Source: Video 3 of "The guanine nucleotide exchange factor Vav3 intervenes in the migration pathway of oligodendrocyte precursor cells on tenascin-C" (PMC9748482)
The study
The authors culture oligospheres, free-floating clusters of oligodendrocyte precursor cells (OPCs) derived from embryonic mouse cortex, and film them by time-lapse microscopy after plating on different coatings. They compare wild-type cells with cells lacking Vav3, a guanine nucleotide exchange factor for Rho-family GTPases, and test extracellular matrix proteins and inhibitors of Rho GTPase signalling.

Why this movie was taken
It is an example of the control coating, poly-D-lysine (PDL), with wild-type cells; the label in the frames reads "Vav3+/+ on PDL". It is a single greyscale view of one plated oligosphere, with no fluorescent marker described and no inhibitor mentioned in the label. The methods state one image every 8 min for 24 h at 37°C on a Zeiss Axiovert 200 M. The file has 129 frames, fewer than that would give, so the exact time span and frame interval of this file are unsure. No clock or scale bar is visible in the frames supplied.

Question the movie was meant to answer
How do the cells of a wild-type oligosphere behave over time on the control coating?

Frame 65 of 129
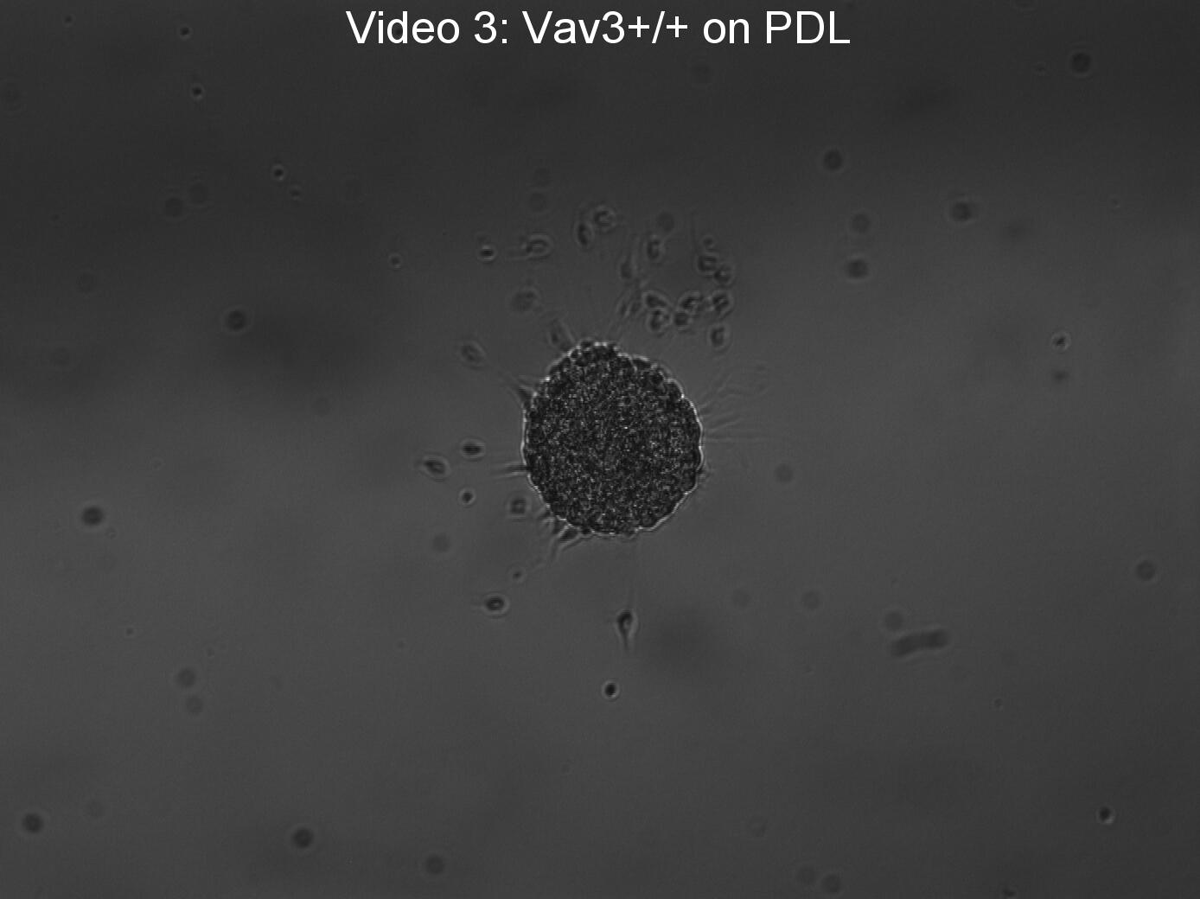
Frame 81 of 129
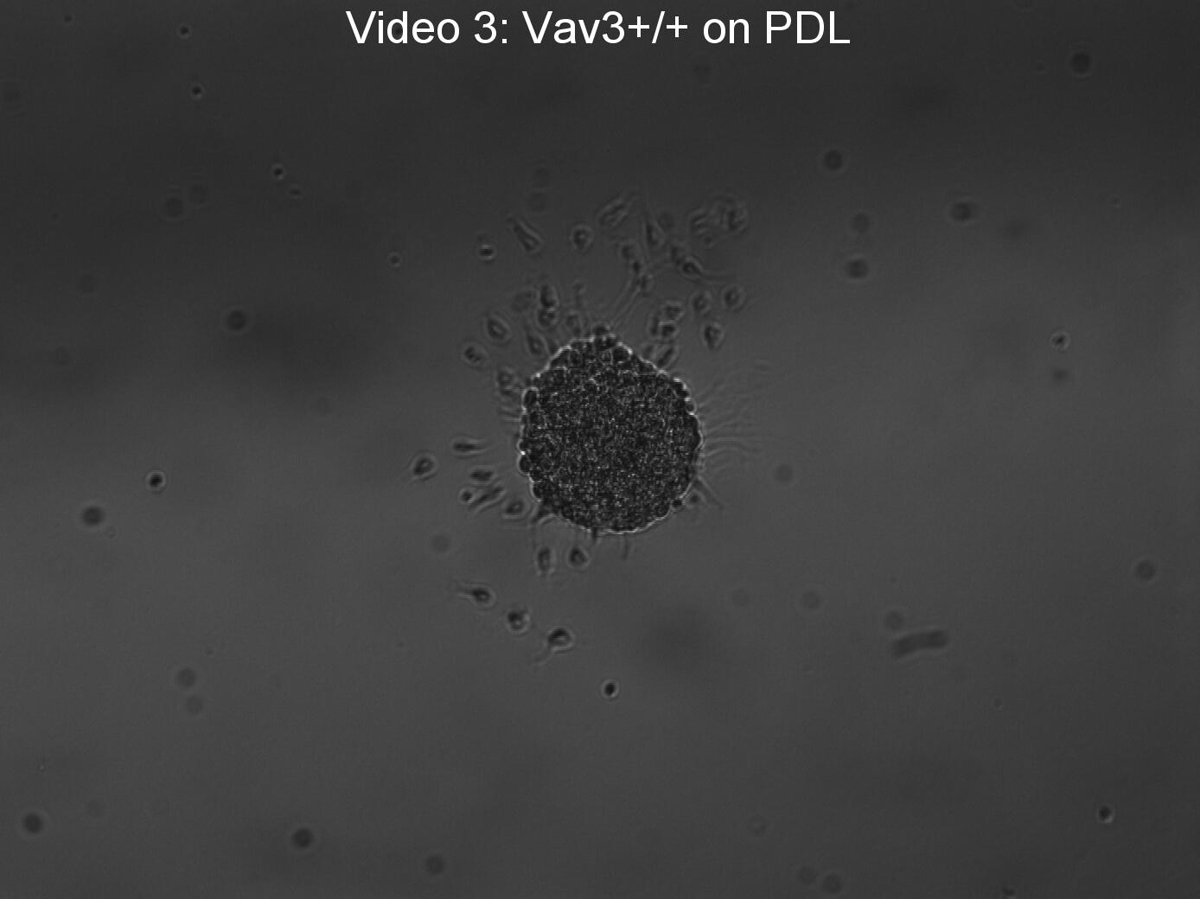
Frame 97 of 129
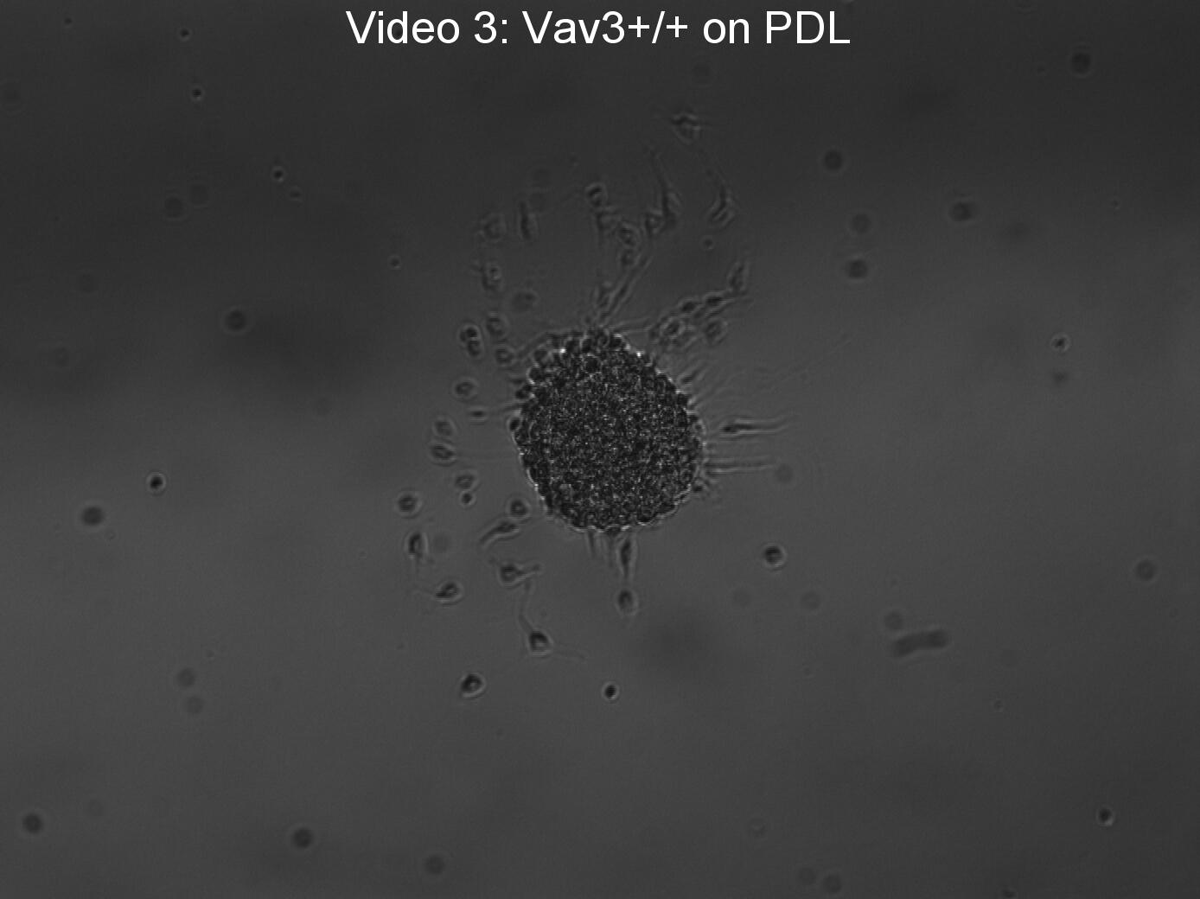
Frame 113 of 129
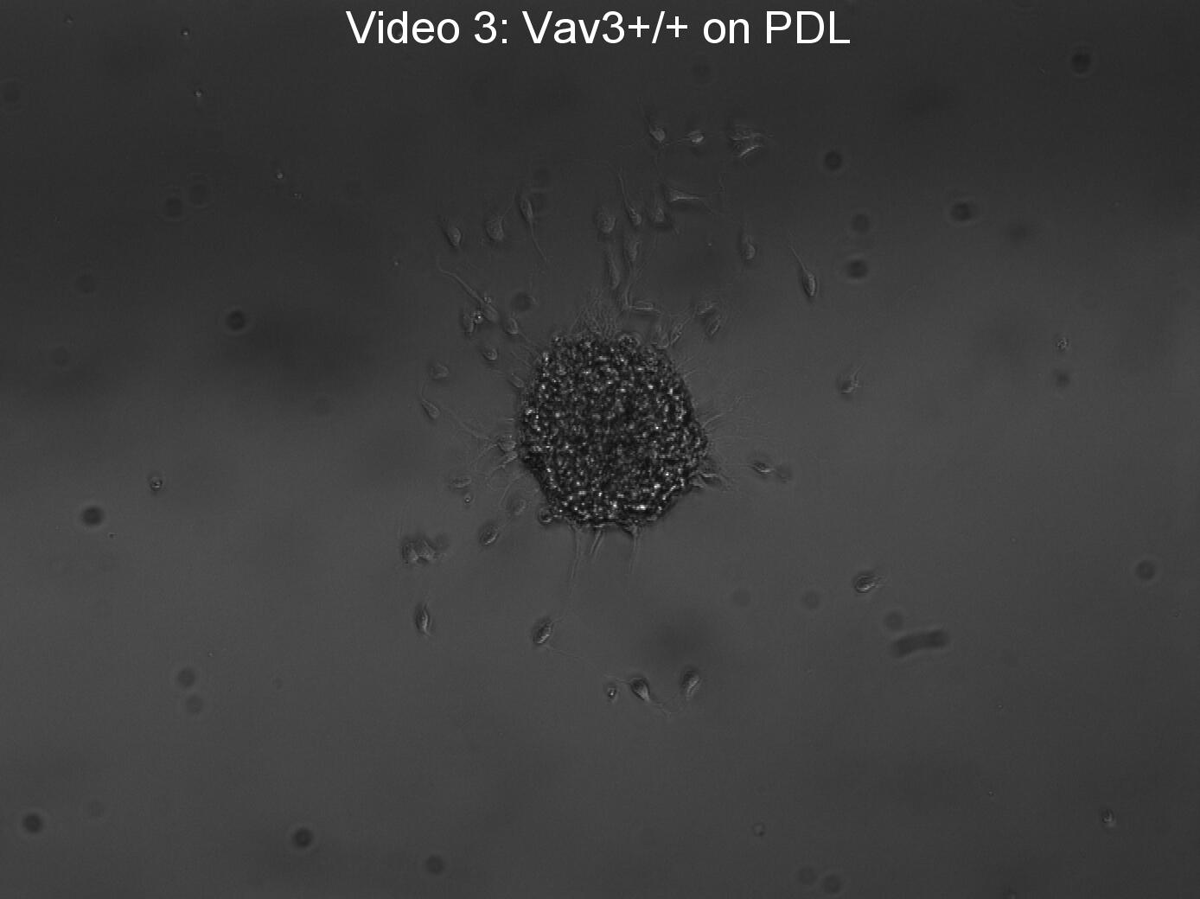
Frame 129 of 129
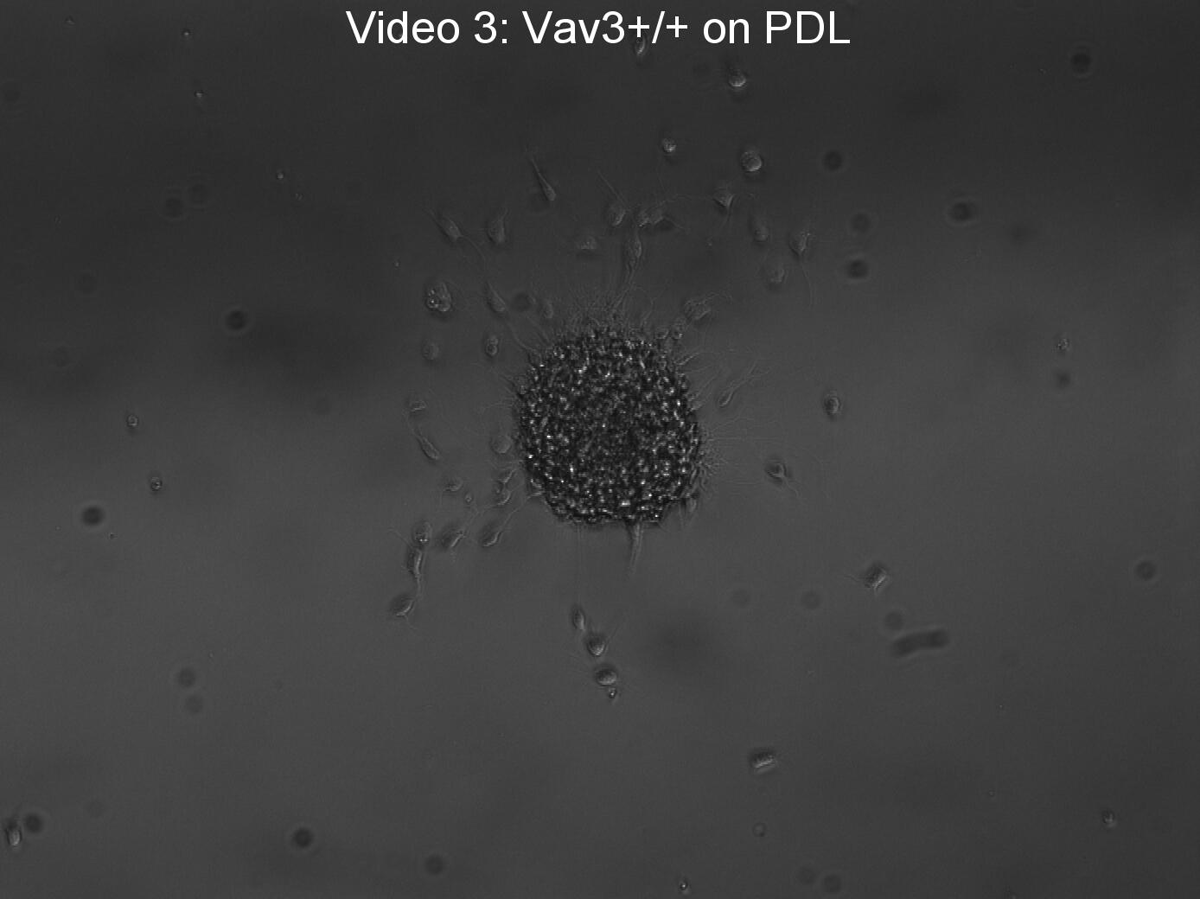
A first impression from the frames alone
Exiting cells park near where their own leading-process tip had reached. Seen: at frame 99 the first cell's leading process extends well ahead of its body. By frame 107 the body lies about where that tip was, and it then moves only slightly through frame 129. The second cell's process extends outward at frame 103, its body sits about at that tip by frame 107, and it barely moves for the next ~20 frames. Inference: process length may set the size of a migration step, with the tip as a fixed anchor and a new cycle needing a new process. On PDL, reach would then be limited by how often processes re-form rather than by body speed. The notes record these exits but not that they stop at a near-predictable place. There are only two cells, and focus changes during the step.

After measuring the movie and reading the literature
Early process tips do not fix stopping places
Cells leaving the cluster send out a long process and pull the body after it, but only 3 of 10 stopped near where the process tip lay before the body left; how far tip and body finally travel does go together, because the tip keeps moving too.

First, what failed or could not be run. The reader's test, stopping place against tip position before the body moves, came out against the claim in ten exits from this one sphere. A second definition of the tip came out partly for it. Vav3-null cells, a second PDL sphere and any anchoring mechanism are untested.

OPCs leave the sphere in a recognisable sequence: a thin process appears, the body runs into it, slows and often pauses. On the right flank, cell 1's body at frame 107 is about 8 px from its frame-99 tip, as the reader saw. But it travels another 35-40 px by frames 112-115 and then drifts partly back. Cell 2 does park, about one cell body short of its frame-103 tip, and later makes processes without a step. So 1 of 2 cells parks. A contrast switch at frame 104 and jitter of up to about 10 px do not explain cell 1's overshoot.

In ten exits registered to a substrate dot, 3 of 10 stop within 12 px of the tip at last contact with the sphere. The correlation is not significant (r=0.39, p=0.27), and one constant distance predicts the stop slightly better (18.7 versus 21.1 px leave-one-out error). In 4 of 10 the tip clearly advances while the body moves, which the reader named as a refutation. C and D extend later processes that their bodies do not follow.

Against my reading: the furthest tip reached, up to or during the step, does correlate with the stop (r=0.79, p=0.007; 0.74 without A, which never stopped). Only 4 of 10 fall within 12 px, tips were read partly by eye and unblinded, and a tip read during the step is bound to track the body. This supports tip and body advancing together, possibly with process reach limiting the step. It does not support a place fixed beforehand.

Elsewhere, two laminin-2 cells pass earlier tip positions and one tenascin-C cell ends away from its tip. Three further movies were only surveyed. Trailing strands hold B and C near their stops, but C stays after its strand breaks, so a tether is at most partial.

All six figures of the source paper show end points, speed, halo and numbers, not tips. Saltatory OPC movement on poly-lysine is known (PMC3648797), and a process-length trigger is known in neurons (PMC11790904). What remains new is only an unconfirmed ten-exit relation. The most economical inference is ordinary saltatory migration.

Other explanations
1) Tip fixed before movement sets the stop (reader). For: G +2, cell 2 -4, E +10 px; cell 1 at 8 px from its frame-99 tip at frame 107. Against: 7 of 10 miss by more than 12 px (C, D, F, cell 1 overshoot by 28-50; A never stops; H 25 short; B +13); tips advance in 4 of 10; C and D make later processes their bodies do not follow. About 0.05.
2) Looser version: furthest process reach, still growing during the step, bounds how far the body goes. For: r=0.79, p=0.007. Against: only 4 of 10 within 12 px; F and B end beyond the furthest tip read, cell 1 later does too; measured partly during the step; tip reading unblinded. About 0.2.
3) Trailing tether to the sphere limits travel. For: B and C keep a thin strand while parked. Against: C stays put after its strand breaks near frame 60. About 0.15 as a contributor; not measured for cells 1 and 2.
4) Common slowing with distance (adhesion, crowding). For: one constant does as well as the departure tip. Against: it does worse than furthest tip in most variants. About 0.2 as a contributor, not tested directly.
5) Focus or jitter artefact. Same movements occur in frames 26-70 without a focus switch. About 0.03 as sole explanation.

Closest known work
Nearest: PMC3648797 (opened, passages read), Happel et al. 2013: OPCs on poly-lysine move in a saltatory manner between rest and movement (mean 10 um/h, maxima 120-140, citing Schmidt et al.); soma front swells before dislocation. Same: stop-and-go body jumps. Differs: no comparison of stop and tip positions in the passages read.
PMC11790904 (opened, passages read): in olfactory interneurons, translocation starts when leading-process length reaches a threshold. It concerns the trigger of a step rather than its end, in neurons.
PMC7490296 (opened, passages read): review of the process-extension then translocation cycle in neurons.
PMC2440755 (abstract opening only): step frequency and distance in neurons.
Left as new: only the unconfirmed n=10 relation between furthest process reach and exit distance in OPCs.

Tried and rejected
My first report used only the departure tip; the furthest-tip test added on recheck gave a significant correlation, so I lowered confidence. Registration: library error; sphere centroid too noisy; wrong debris coordinates, fixed in a check (two dots agree to about 0.3 px SD). Dot correction failed after frame 103. The automatic tip threshold failed once bodies detached, for H, and for late cell 2 (a dust disc lies on its path), so those tips were read by eye from a check. H's 2D path and G's tip are the least certain readings.

